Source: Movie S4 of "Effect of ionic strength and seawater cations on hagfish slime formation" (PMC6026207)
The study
The authors collect slime exudate from anaesthetised Atlantic hagfish (Myxine glutinosa), store it in oil or a stabilising buffer, mix it with waters of different salt content, and test how ionic strength and particular cations affect the slime. The exudate contains mucin vesicles and thread skeins; each skein is a single long protein thread coiled up like a ball of wool.

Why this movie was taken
It shows single skeins in high ionic strength solutions, as a counterpart to movies in ion-free and low-salt water. The text cites it for 100 and 500 mM NaCl, seawater and artificial seawater lacking certain cations; which clip shows which solution is unsure. Transmitted light microscopy (20x or 40x objective), unstained, so colour reports no marker. The first and last frames differ in tint and look like separate clips shown in turn. Scale bar 100 µm in the last frame, none in the first. No clock is visible in these frames; frame interval and playback speed are not stated.

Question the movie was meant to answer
What do the skeins do in high ionic strength solutions, where on the skein does any change occur, and how fast?

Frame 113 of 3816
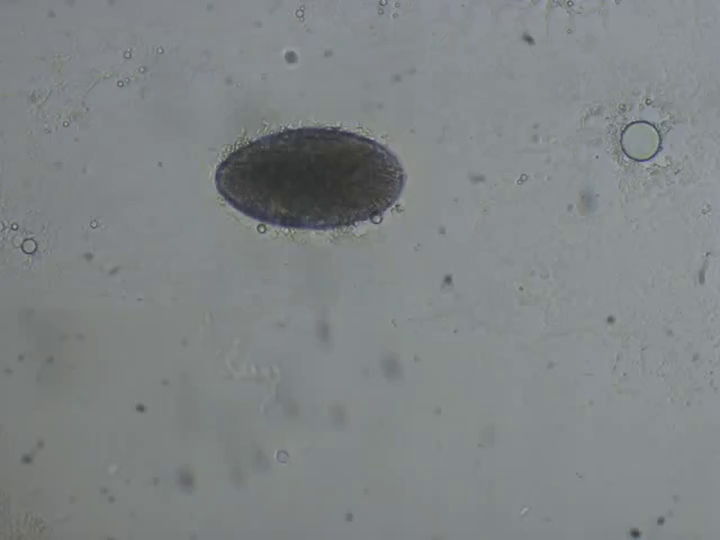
The dark ellipsoid is a single thread skein, the product of a gland thread cell from the hagfish slime gland. From other work, that cell packs one continuous thread of intermediate-filament-type protein, about 15 cm long and thinner at both ends, into ordered, staggered loops (PMC4931674). On release the cell loses its plasma membrane, leaving the skein exposed to the water. In slime, mucin vesicles swell and burst in seawater while skeins unravel, and together mucus and threads trap water in a soft network. Studies of Pacific hagfish, and later of this Atlantic species, suggest that a water-soluble protein glue between the loops must dissolve, letting the coiled thread's stored elastic strain spring it open; earlier Atlantic work held that flow and mucus must pull it open instead (PMC4931674, PMC5550916). The experiment asks whether high salt permits this release, and where it starts.

Here the skein is still tightly wound: its outline is smooth and closed, its interior is dense enough to block most light, and no loop stands away from the surface. Fine streaks near one tip are probably packed thread loops. The granular fringe clinging to the skein may be mucin or cell residue, and the round refractile bodies could be storage-oil droplets or vesicles; neither can be identified here. The title card just before this clip names 100 mM NaCl (I = 0.1 M), with movies sped up 6x, so that is presumably the test solution; whether it has reached the skein yet, one frame cannot show.

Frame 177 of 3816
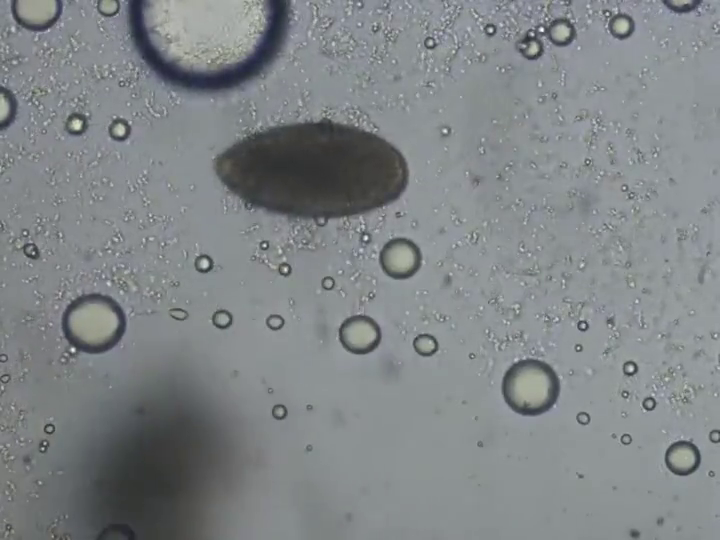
The skein has probably just met the test solution. Between frames 134 and 145 its surroundings are abruptly replaced, while it stays almost in place. Round drops appear, joined by a fine strand that breaks while the stretched drops round up. This looks like storage oil being displaced and pinching into droplets under surface tension, rather than thread leaving the skein. If so, the intact skein in the previous frame was still under oil and says nothing about its stability in salt.

The skein does not spring open on contact: its loops remain packed and no thread emerges. It becomes slightly narrower, with a more pointed, translucent tip on one side, possibly the first loosening as water reaches the protein glue there, though slight rolling or the new medium's optics could also explain it. Numerous granules around it now stand out; they may be mucin vesicles or fine oil droplets, so mucin swelling cannot be judged.

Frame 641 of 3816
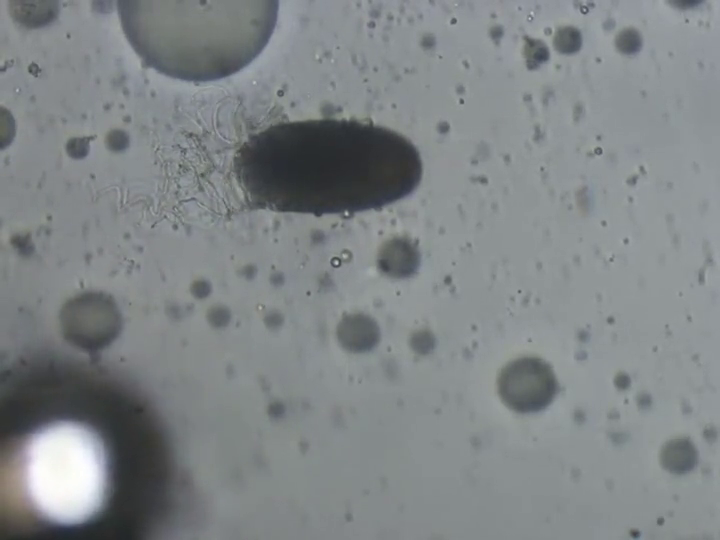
The skein is now unravelling from one end: the pointed, translucent tip noted earlier sheds its thread as loose, wavy loops, which supports reading that tip as the weak spot. The tip is still closed at frame 253, but by 274 a first small loop stands off it, roughly 130 frames after the surroundings were replaced. By 330 strands reach away from the tip, and loops then come free progressively until the end is blunt and a tangle lies beyond it. Because this footage is labelled as sped up, the real process is slower still. This is gradual peeling rather than a burst, probably because the glue dissolves from the exposed tip inward, freeing successive loops to spring out with their stored strain. The loops stay curled and spread out, so little pull seems to be straightening them, although a large out-of-focus bubble or drop passes nearby and some flow cannot be excluded.

The flanks and opposite end remain tightly packed; the body's darker look is at least partly a focus change. That change also makes the fading of the surrounding granules poor evidence for mucin vesicle rupture.

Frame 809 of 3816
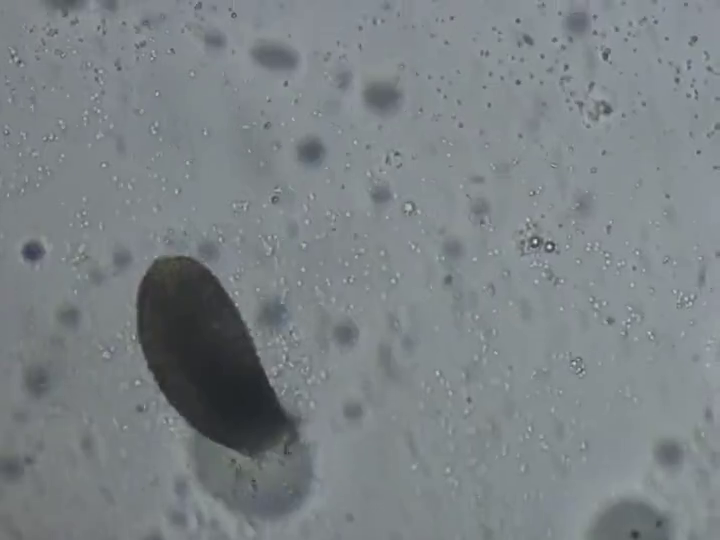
The first skein keeps loosening at the end that opened earlier, but only slightly. Through frame 799 its edge becomes a little more ragged, with arcs of thread standing off it, while the loose tangle hardly spreads and the flanks and far end stay packed. Release has therefore become slow and remains confined to one end, probably because water reaches and softens the glue there only layer by layer. The large bubble drifts past, yet the tangle and nearby drops barely move, so flow is probably pulling little on the thread; without that pull, freed loops seem to stay curled by the skein.

By frame 806 the movie has cut to a different skein, so its shape is not re-coiling. No new title card intervenes, so it is presumably also in 100 mM NaCl. This skein is curved and tapers to a narrow end lying against a pale drop, probably oil. Its body is packed, but the narrow end is translucent and ragged with a small dark tuft on one edge, probably the first loops coming loose. Clustered refractile granules around it may be mucin vesicles, but their identity and state cannot be judged yet.

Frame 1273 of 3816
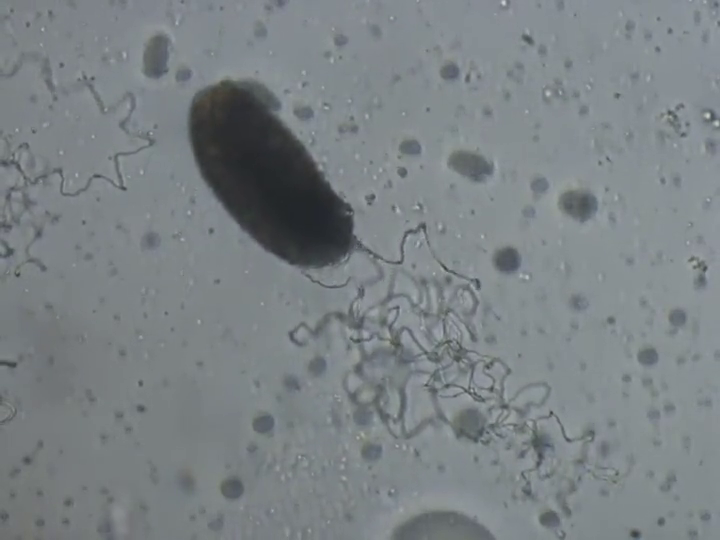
This second skein also unravels from one end, the narrow tip, which supports end-first release. By frame 820 its small tuft juts outward and curled loops stand beside it, while the pale drop still lies against the tip; by 855 the drop is clear and loops extend about three quarters of a skein length. The tangle then grows more slowly to about one and a half skein lengths. The packed body hardly shortens; only its tapered tip becomes blunt. Its flanks keep a fine, regular scalloping, probably edge-on thread loops still bound together, so most of the thread remains stored.

Because loops are free before the pale drop separates, its departure cannot have started the release, although its movement may have tugged on the thread. By frame 1273 a thread runs from the tip's edge toward the tangle, consistent with loops paying out one after another. The freed thread stays bent and wavy, so it bears little tension. Loose thread drifting in nearby probably comes from another skein. The refractile granules become sparse, possibly through mucin vesicle rupture, but focus shifts and drift could also explain this.

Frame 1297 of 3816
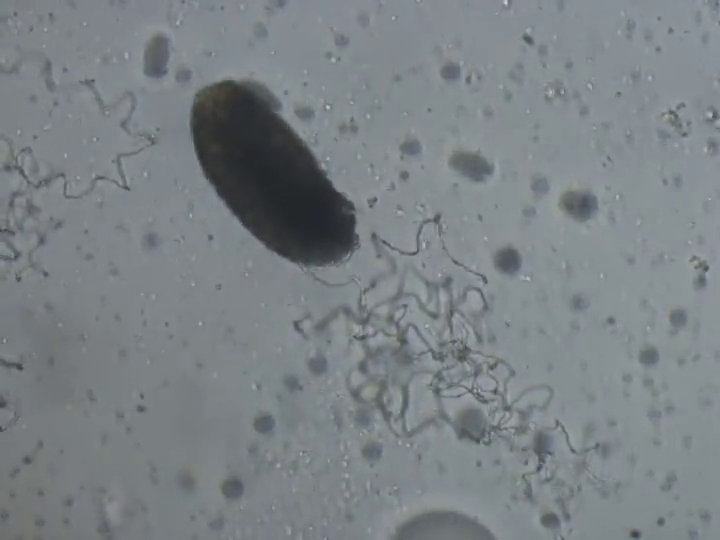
The skein releases one bound loop, a quick step within the slow peeling. At frame 1273 the thread at the tip's edge seems to have two legs, the sharper one and a fainter one turning back toward the tangle. Their meeting point stretches slightly, lets go by about frame 1289, and then stands clear of the packed body. I earlier read this thread as one paying out toward the tangle; it now looks more like the bend of a loop still stuck to the tip, though a broken thread cannot be excluded with one leg out of focus.

The freed bend moves away farther than the skein or tangle shifts, while nearby drops barely move, so stored bending strain or mild tension probably pulled it off once its glue weakened. A second strand from the tip's underside still leads to the tangle and is probably the continuing connection. The packed body is otherwise unchanged, so only a single contact was lost.

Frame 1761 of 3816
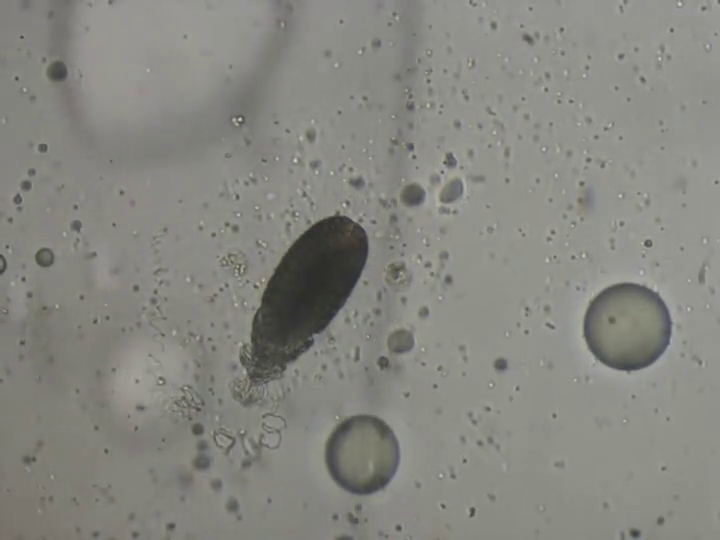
The movie has cut to a third skein, again without a new title card, so presumably still in 100 mM NaCl. At first it lies tightly wound in a granular fringe, probably in storage oil. The view darkens at about frame 1324, and by 1331 drops and moving streaks surround the skein, so the solution has probably just arrived. The skein then unravels from its narrow end, strengthening the case that this end is the weak spot. At frame 1345 the tip is closed; by 1387, as focus shifts, a star-shaped zigzag and curled loops already lie beyond it. The first loops therefore came free within about 60 frames of the solution arriving, although blur hides the exact moment. By frame 1506 the zigzag has relaxed into rounded, hanging loops. Release then slows: the shed loops barely move through frame 1761, while loosening creeps a little up the body, leaving a cone of frayed loops below a stepped shoulder. Probably the glue softens along this front, while the loops behind it remain bound. With little pull on them, freed loops stay bent close to the skein.

The dense halo of refractile granules thins mainly before frame 1529. Mucin vesicle rupture or dispersal could explain this, but focus also shifts. Two rounded granule clusters beside the skein persist, so if they are vesicles, not all have burst.

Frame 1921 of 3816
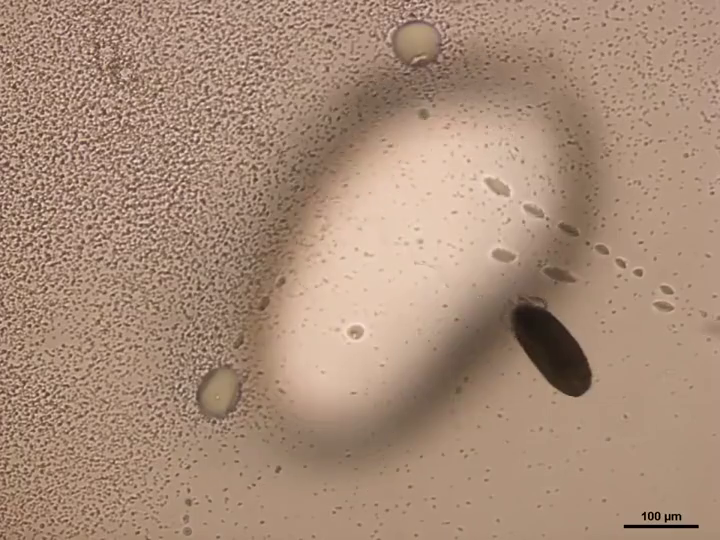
The third skein has practically stopped unravelling. Through frame 1841 its frayed cone, stepped shoulder and shed loops hold their shape and place, so the remaining glue is not visibly yielding. A blurred bubble or drop drifts past without moving them, so little flow pulls on the thread; whether release stalled or is only very slow cannot be told.

The movie then cuts, after a title card reading "500 mM NaCl (I = 0.5 M)", which presumably names the clip that follows. The new skein is about 150 µm long and still compact. Its flanks and far end are smooth, but a few small arcs stand off the end beside the large bubble or drop, probably loops just coming free, again end-first.

A crowd of granules, each several micrometres across, thins toward the skein. Their size would fit intact mucin vesicles, but fine oil droplets are possible. The larger elongated bodies lie in rows, probably oil strands broken up during mixing.

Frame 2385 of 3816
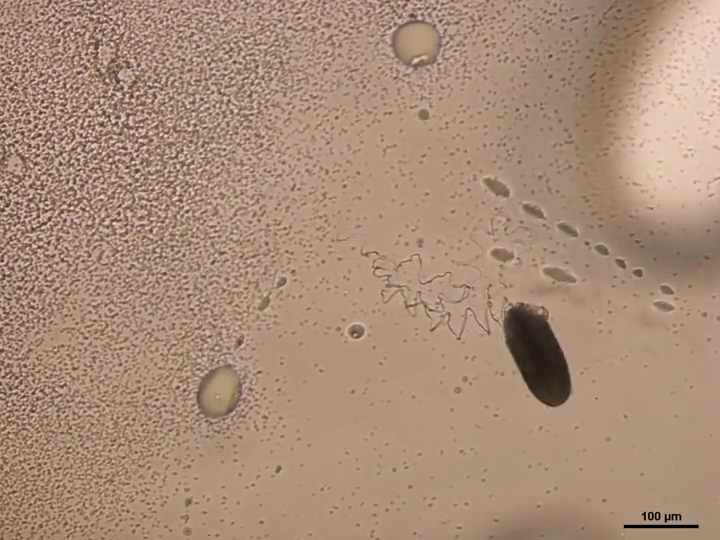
The skein in what is presumably 500 mM NaCl unravels from the end where the first arcs stood off, so high ionic strength with Na⁺ alone evidently permits release. Release is fast at first: loops fan out by frame 1998, and by about frame 2153 loose thread reaches far beyond the skein. It then slows to gradual spreading, ending with a tangle over 200 µm long, plus a fainter group of loops among the drops. The packed body is scarcely shorter, so most of its thread remains stored.

The freed thread keeps regular zigzag bends, probably a memory of its packed loops, and stays slack. It extends sideways while the receding bubble moves off elsewhere and nearby drops hold still, which favours stored strain, though local flow cannot be excluded. The skein pivots slowly, perhaps pushed by its own loops.

Most of the dense granule crowd persists; if these are mucin vesicles, most have not ruptured.

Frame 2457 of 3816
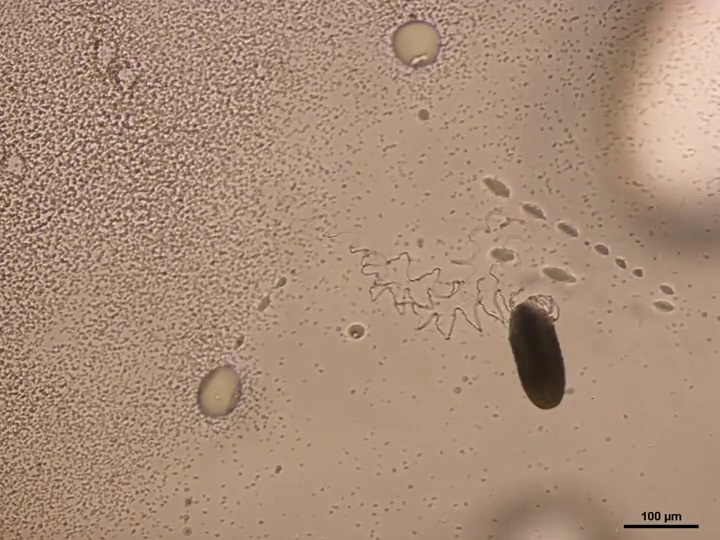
The skein keeps releasing thread from its opened end, still slowly. Loops that formed a low, crumpled cap at frame 2385 rise steadily into an open crown about 25 µm tall, so the outermost layers have probably lost their glue while deeper loops stay bound. The crown is dense because these loops have loosened without yet being carried away; little seems to be pulling on them.

The older tangle shifts roughly 15 µm away from the skein while the opened end swings slightly the other way, and more slack thread lies between them. The skein's body pivots without visibly shortening, and nearby drops hold their places. Elastic loops pushing against one another and the body would explain both movements, which fits the earlier idea of stored strain. The bubbles at the edges shift, however, so weak flow acting on this very flexible thread remains possible.

The granule crowd is essentially unchanged, so no widespread rupture accompanies this release.

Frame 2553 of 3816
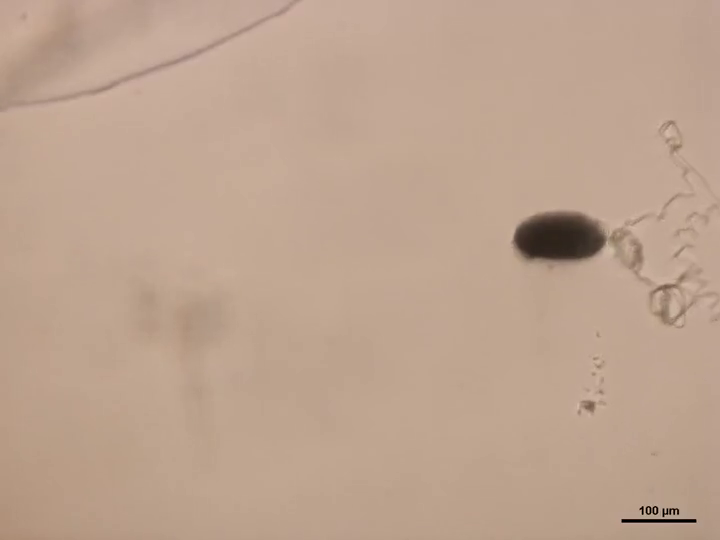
The 500 mM NaCl clip has ended. A title card now announces artificial seawater without K⁺ and Na⁺ (I = 0.19 M), so the new skein is presumably in that solution. It too has released thread from one end, while its flanks and opposite end remain packed. Release evidently needs neither added Na⁺ nor K⁺; from other work, artificial seawater still supplies Mg²⁺ and Ca²⁺. Thread is already free when the skein is first seen, so the onset cannot be timed.

By frame 2553 the tangle lies farther from the body, and coils near the opened end appear as ring-like clumps. Probably several loops came away together, still partly glued or keeping their packed curvature, though sharper focus also reveals them. The body moves roughly 50 µm sideways while nearby debris shifts much less, in another direction. Uneven flow, thread tension or both could be pulling here. Few granules are visible, but without an earlier view this cannot show mucin vesicle rupture.

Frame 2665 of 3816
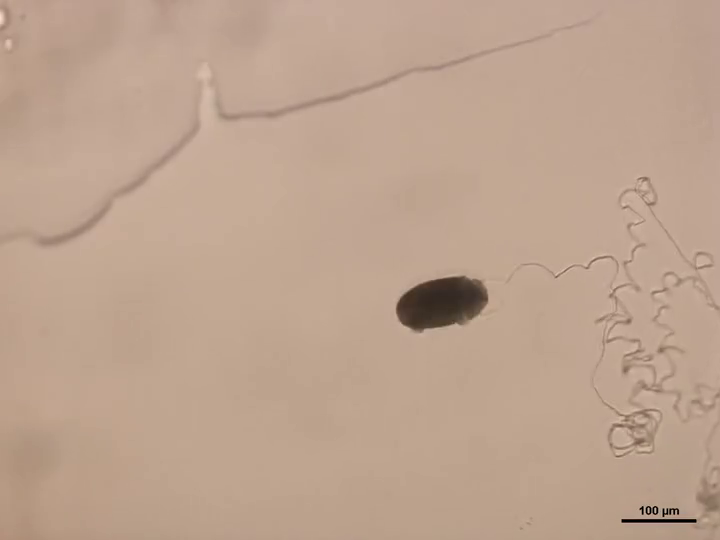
The released thread is now loosening in two stages: loops leave the skein in partly bound packets, and the packets then separate. The oval clump beside the opened end holds together through frame 2572, moves away, elongates by frame 2609, and by frame 2646 has opened into a row of zigzag arcs. This supports the earlier guess that residual glue held the loops together. The neighbouring ring clump, however, persists, so release is uneven even within one tangle.

That ring's distance from the skein tip roughly doubles to about 270 µm, while a thin strand still bridges the widening gap. The body hardly shortens, so unfolding of already freed loops probably supplies much of this spread, though some new thread may also pay out from the slightly frayed end. The strand stays wavy, indicating little tension.

Skein and debris shift largely together, as expected from stage movement, but the nearby fluid boundary also advances, so flow may help pull the tangle away. The halo around the skein near frame 2628 is blended frames, not swelling.

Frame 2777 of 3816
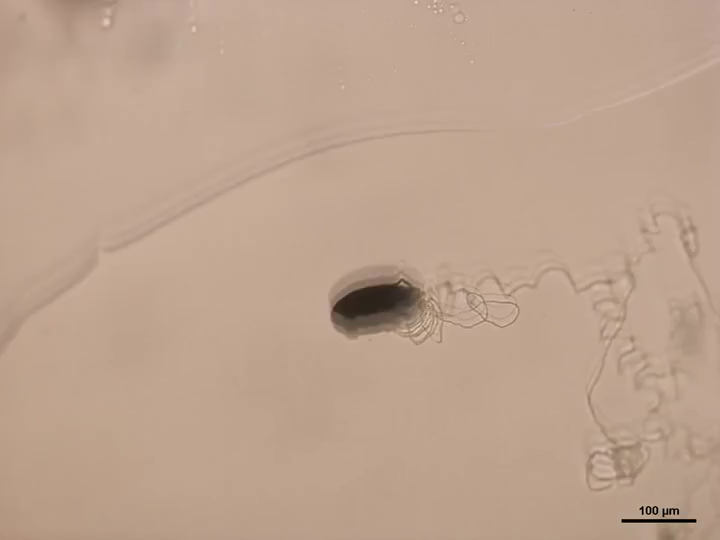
The skein is now visibly releasing new thread, so the earlier idea that unfolding of already freed loops supplied most of the spread no longer covers what is happening. The opened end is only slightly frayed at frame 2684, but by 2721 it carries a fan of nested arcs on one flank, one longer loop beyond them, and a tuft on the other flank. The arcs keep similar curvature and spacing, as expected if ordered loops loosen layer by layer while still partly glued.

By frame 2758 the tuft has shrunk to a small peak and the strand to the old tangle has gained zigzags beside it, so the tuft probably paid out into that strand. The strand stays slack although the tangle moves slightly farther off, which favours stored strain over hard pulling; the fluid boundary is closing in, however, so flow may assist.

The packed body barely shortens, and its final layered halo is frame blending. Skein and tangle shift together near frame 2702, probably through stage movement.

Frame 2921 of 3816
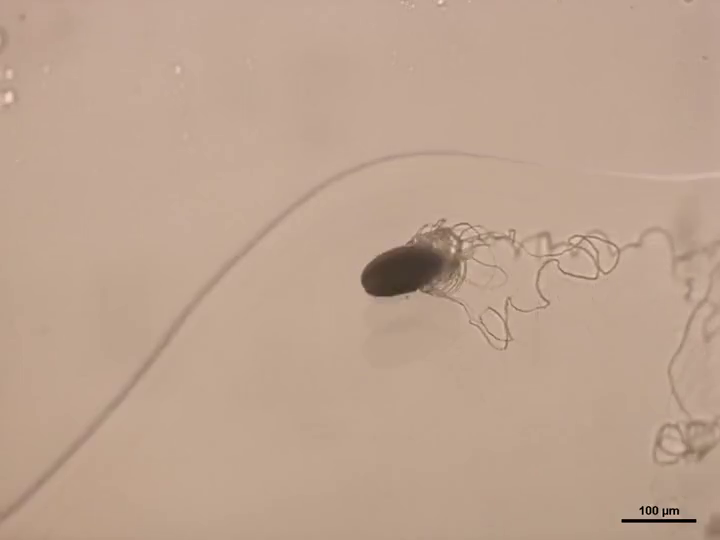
The skein now loosens across its whole opened end, rather than mainly along one flank and a tuft. The nested arcs seen at frame 2777 open through frame 2825, and one becomes a long, slack loop. By frame 2849 the small peak on the other flank has been replaced by arcs leading outward. Little more happens until about frame 2873. By frame 2897 a translucent crown of crowded loops bulges beyond the body, and it is fuller by frame 2921. A focus change sharpens it, but its spread past the old outline suggests that several layers lost their glue nearly together, as in the 500 mM NaCl crown.

The long loop moves farther off, paying out a straighter strand that may carry mild tension. Most other thread stays bent, and the old tangle moves only slightly farther away, so stored strain probably drives the crown. The nearby fluid boundary keeps closing in, however, so flow may help. The far end and most of the body remain packed.

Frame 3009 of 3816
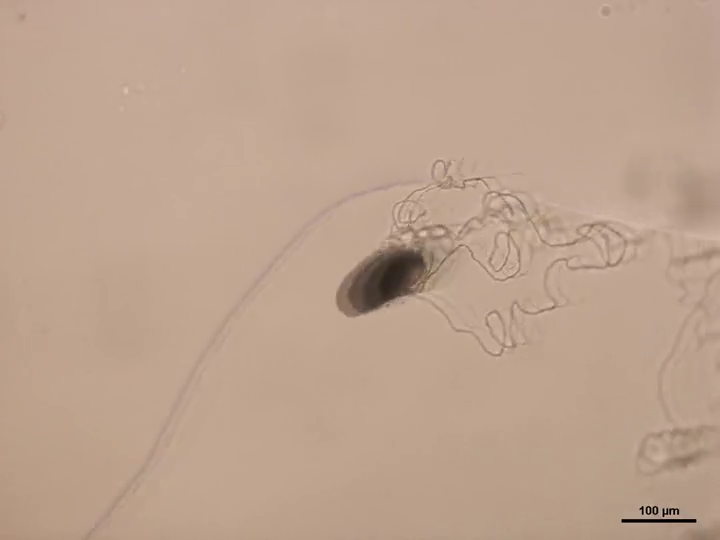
The crown now breaks up into packets of loops that leave the skein in turn, repeating the two-stage loosening seen in the older tangle. Its upper part is still crowded at frame 2936, loosens by 2950 and lifts by 2965. By 2980 a ring-like clump stands clear, tethered by a strand that lengthens through 2994. By 3009 the clump lies roughly 100 µm from the body, and a second clump is rising behind it, although frame blending makes its exact position uncertain. Probably the glue fails between groups of loops before it fails within them.

The first clump travels toward the advancing fluid boundary, so simple pushing by that boundary is unlikely to have freed it; stored strain fits better, although flow along the boundary remains possible. The strands are gently curved, suggesting little tension.

The body tilts as thread leaves, perhaps pushed by its own loops, but barely shortens, and its far end stays packed. Its layered edge in the last frame is blending.

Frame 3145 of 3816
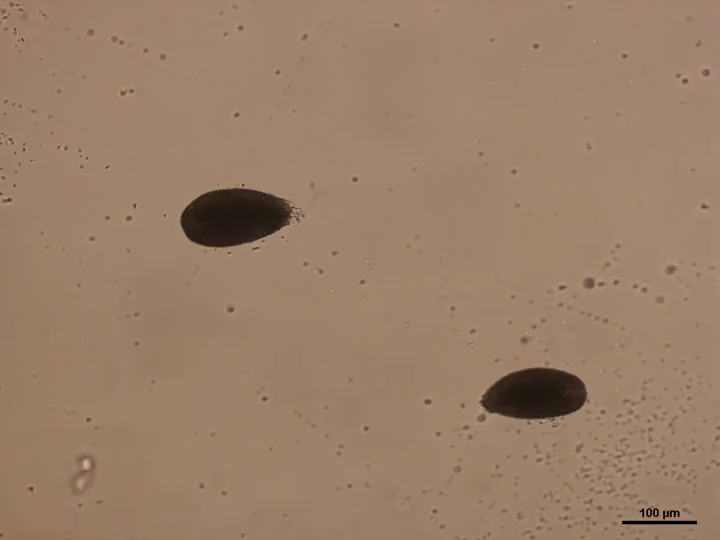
The skein in seawater without K⁺ and Na⁺ keeps paying out loops in packets until its clip ends. The second clump, still close to the body at frame 3009, stands roughly 90 µm away by frame 3077, while the first reaches about 160 µm. The strand between the second clump and the body lengthens and stays gently bent, so glue yields at the opened end under little tension. The body stays packed.

The next title card announces artificial seawater without Ca²⁺ and Mg²⁺ (I = 0.51 M), "movies 6x sped up". The 100 mM NaCl card carried the same label but the two cards between did not, so rates cannot be compared directly with the 500 mM NaCl clip or the clip without K⁺ and Na⁺. Two new skeins remain tightly wound. One has a fringe of small arcs at its narrow end, probably the first loosened loops; the other has no clear free loops, only a slightly rough narrow tip. If that fringe formed here, release can start without added divalent cations, but its onset was not seen. Clustered granules near the second skein may be unruptured mucin vesicles or oil droplets.

